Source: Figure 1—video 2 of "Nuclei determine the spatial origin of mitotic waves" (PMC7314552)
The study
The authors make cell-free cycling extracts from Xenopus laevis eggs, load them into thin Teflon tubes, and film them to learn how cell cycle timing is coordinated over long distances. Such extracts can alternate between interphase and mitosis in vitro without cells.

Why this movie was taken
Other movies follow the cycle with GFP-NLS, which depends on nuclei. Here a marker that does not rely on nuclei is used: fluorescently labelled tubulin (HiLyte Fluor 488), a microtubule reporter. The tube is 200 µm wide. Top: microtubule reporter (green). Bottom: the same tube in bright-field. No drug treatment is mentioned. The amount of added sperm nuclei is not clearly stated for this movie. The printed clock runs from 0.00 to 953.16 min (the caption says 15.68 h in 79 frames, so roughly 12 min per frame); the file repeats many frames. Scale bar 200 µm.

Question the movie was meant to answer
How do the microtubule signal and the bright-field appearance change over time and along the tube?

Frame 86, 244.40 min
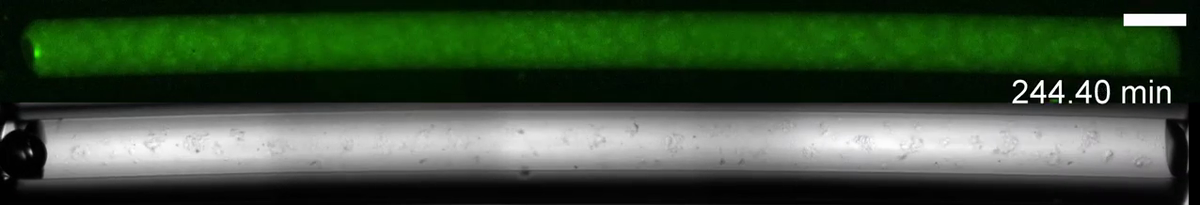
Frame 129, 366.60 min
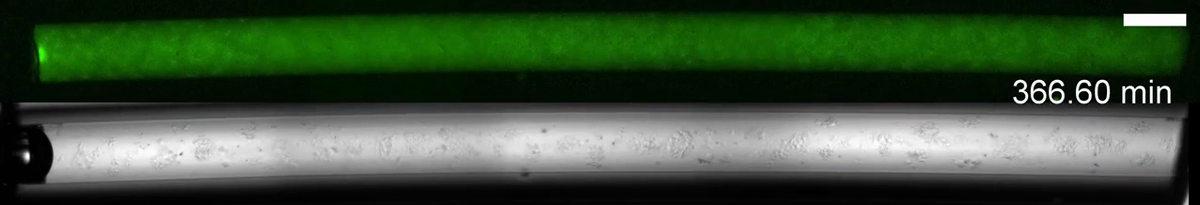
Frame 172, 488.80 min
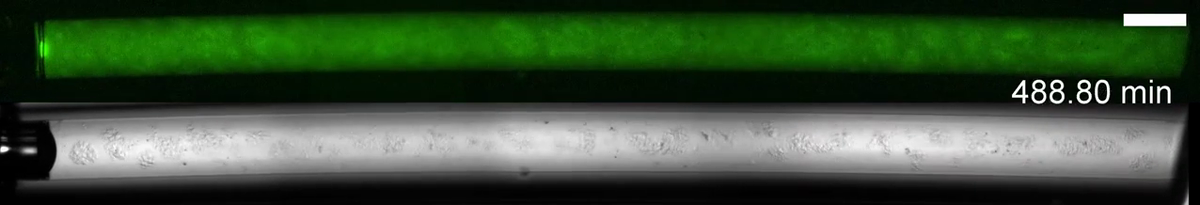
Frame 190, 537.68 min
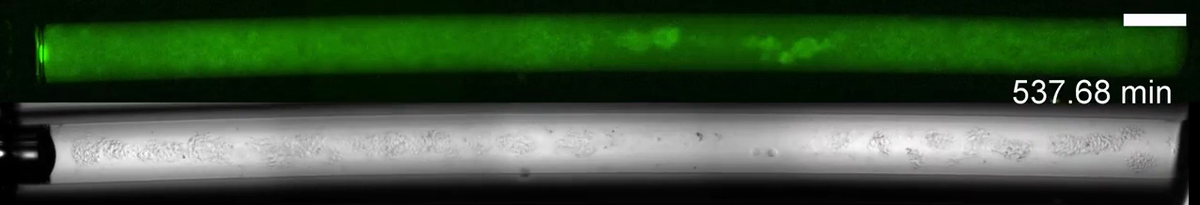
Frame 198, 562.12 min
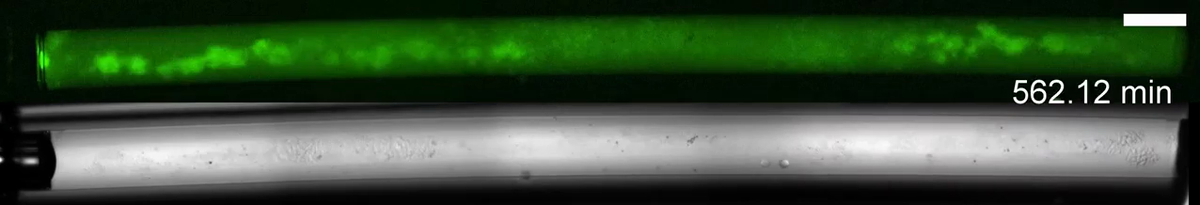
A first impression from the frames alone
Nuclei rebuild as larger granular clusters, often near the same places after each mitosis. Seen: beside the bubble, small scattered bodies at early times become a loose cluster by 269–379 min. It disappears in mitosis and returns at 464 min as a compact, round, granular patch of about 85 µm near the same place, which still looks granular at 513–538 min. The spread of individual, well separated nuclei expected after successful segregation is not evident. Inference: spindles may fail to separate chromatin far enough, so many small nuclei or karyomere-like parts re-form side by side. The return to place could reflect chromatin held by residual microtubules or membrane. Fusion into one nucleus is not shown.

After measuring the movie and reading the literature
Frog-extract nuclei rebuild as growing, lumpy clusters
In one tube of frog egg extract, nucleus-like bodies came back after mitosis as larger, lumpier groups, and between the last two interphases, though not the pair before, the groups lay in matching places; whether copied chromatin failed to separate or was gathered again afterwards was not seen.

Two things the first reader proposed are not shown. Return to the same places holds in 1 of 2 consecutive interphase pairs of this tube (r = 0.45 against a null limit of 0.18; the other r = 0.11). Failed segregation is not seen at all: frames are 12 min apart and chromatin is unlabelled. The chromatin-tracking and motor-inhibition tests cannot be run here.

What is seen is a change in what mitosis leaves behind. Small scattered bodies vanish with the mitotic wave and return as coarser granular patches. Tube-wide texture above the static background rises 1.9-fold between 244-257 and 489-525 min. Texture mixes size, number and contrast, and thresholded diameters did not rise clearly. The patch by the bubble is about 90 x 80 µm by eye.

That the patches are nuclear is inferred from siblings. In 2 GFP-NLS movies similar lumpy clusters import the reporter, including one made with purified DNA, which lacks sperm centrosomes by the source's account. There, one cluster was followed through four interphases. Patches appear in Video 1 with few nuclei, and none in the cropped part of its no-nuclei tube. Clusters were thus seen in 3 of 5 movies; the other two were not judged.

In Fig 1 video 1, one tube, sites numbered 19-26 over six windows. About a quarter of the last 22 sites held an object near or above 4170 µm², against 1100 µm² for the first upper quartile, but the median moved only from 1012 to 1292 µm². So some sites grow, not all. Lumps per area stayed flat. Sites lay nearer their previous places than chance in 3 of 5 pairs, and the late windows mix interphases.

Two readings remain. Replicated chromatin may never be dispersed (about 0.5), or daughters may separate and be gathered again (about 0.35). The second gains from patches closing up on the midline within one interphase and from tubulin chains at 562 min. Karyomere-like parts are not resolvable.

The source already plots 16-17 nuclei through five cycles with rising size spread and streaks kept in place, without discussing clusters in the text I read. The nearest opened paper, Afanzar 2020, reports sperm nuclei dividing 1.71-fold per cycle and phage-DNA compartments that generally do not divide. What is left as new is narrow: non-multiplying, partly growing sperm-derived sites in a tube. Filming histone, tubulin and GFP-NLS together at 1 min intervals would decide between the two readings.

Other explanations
1. Segregation, then re-gathering or crowding. For: patches close up on the midline within one interphase; tubulin chain; return to place fails in one of two pairs. Against: in Fig 1 video 1 early-cycle sites reappear near their former places (first two pairs). About 0.35, and it may act together with the best explanation.
2. Karyomere-like parts of one nucleus that stay unfused. For: lumpy GFP-NLS. Against: lumps persist to late interphase in the views taken. Not resolvable at 5x; about 0.1, overlapping.
3. Organelle or membrane aggregates. Against: GFP-NLS import in 2 sibling movies; none seen in the no-nuclei crop. Not tested in the main movie itself; under 0.1.
4. Static texture or focus. Against: patches vanish and return with mitosis. For: static texture did spoil the first place test. Under 0.05 for the clusters, more for the return to place.

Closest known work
PMC7755385 (Afanzar 2020; opened, passages) is nearest: in cycling Xenopus extract sperm nuclei and compartments generally divide (1.71-fold per cycle in the experiment shown) and separate; phage-DNA nuclei replicate but compartments generally do not divide. Same: replication without division of sites is already known for DNA lacking centrosomes. Left as new: a nearly constant number of growing, lumpy sites in a sperm-supplemented tube, and this is already plotted, as counts and sizes, by the source.
PMC7314552 (source; opened): plots number, size and place; cluster structure not described in passages read.
PMC8465277 (review; opened, passages): says compartments undergo multiple rounds of division (Cheng and Ferrell; original not opened).
PMC7759381 (aster movement; search result only): not opened.

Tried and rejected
Bright-field place correlation, first version: failed its mitotic control. Corrected version: 1 of 2 pairs. Thresholded patch diameters: no clear growth, and patch fraction stays high after cycling stops. Outline of the bubble-side cluster: joined to the meniscus. GFP-NLS site distances: 3 of 5 pairs; late windows mix interphases. Peaks per area: flat. Searches on multinucleate clusters, karyomeres and spindle fusion gave no direct match. Not run: separate focus test, per-site growth tracking, zoomed views of Video 2 and the importazole movie.

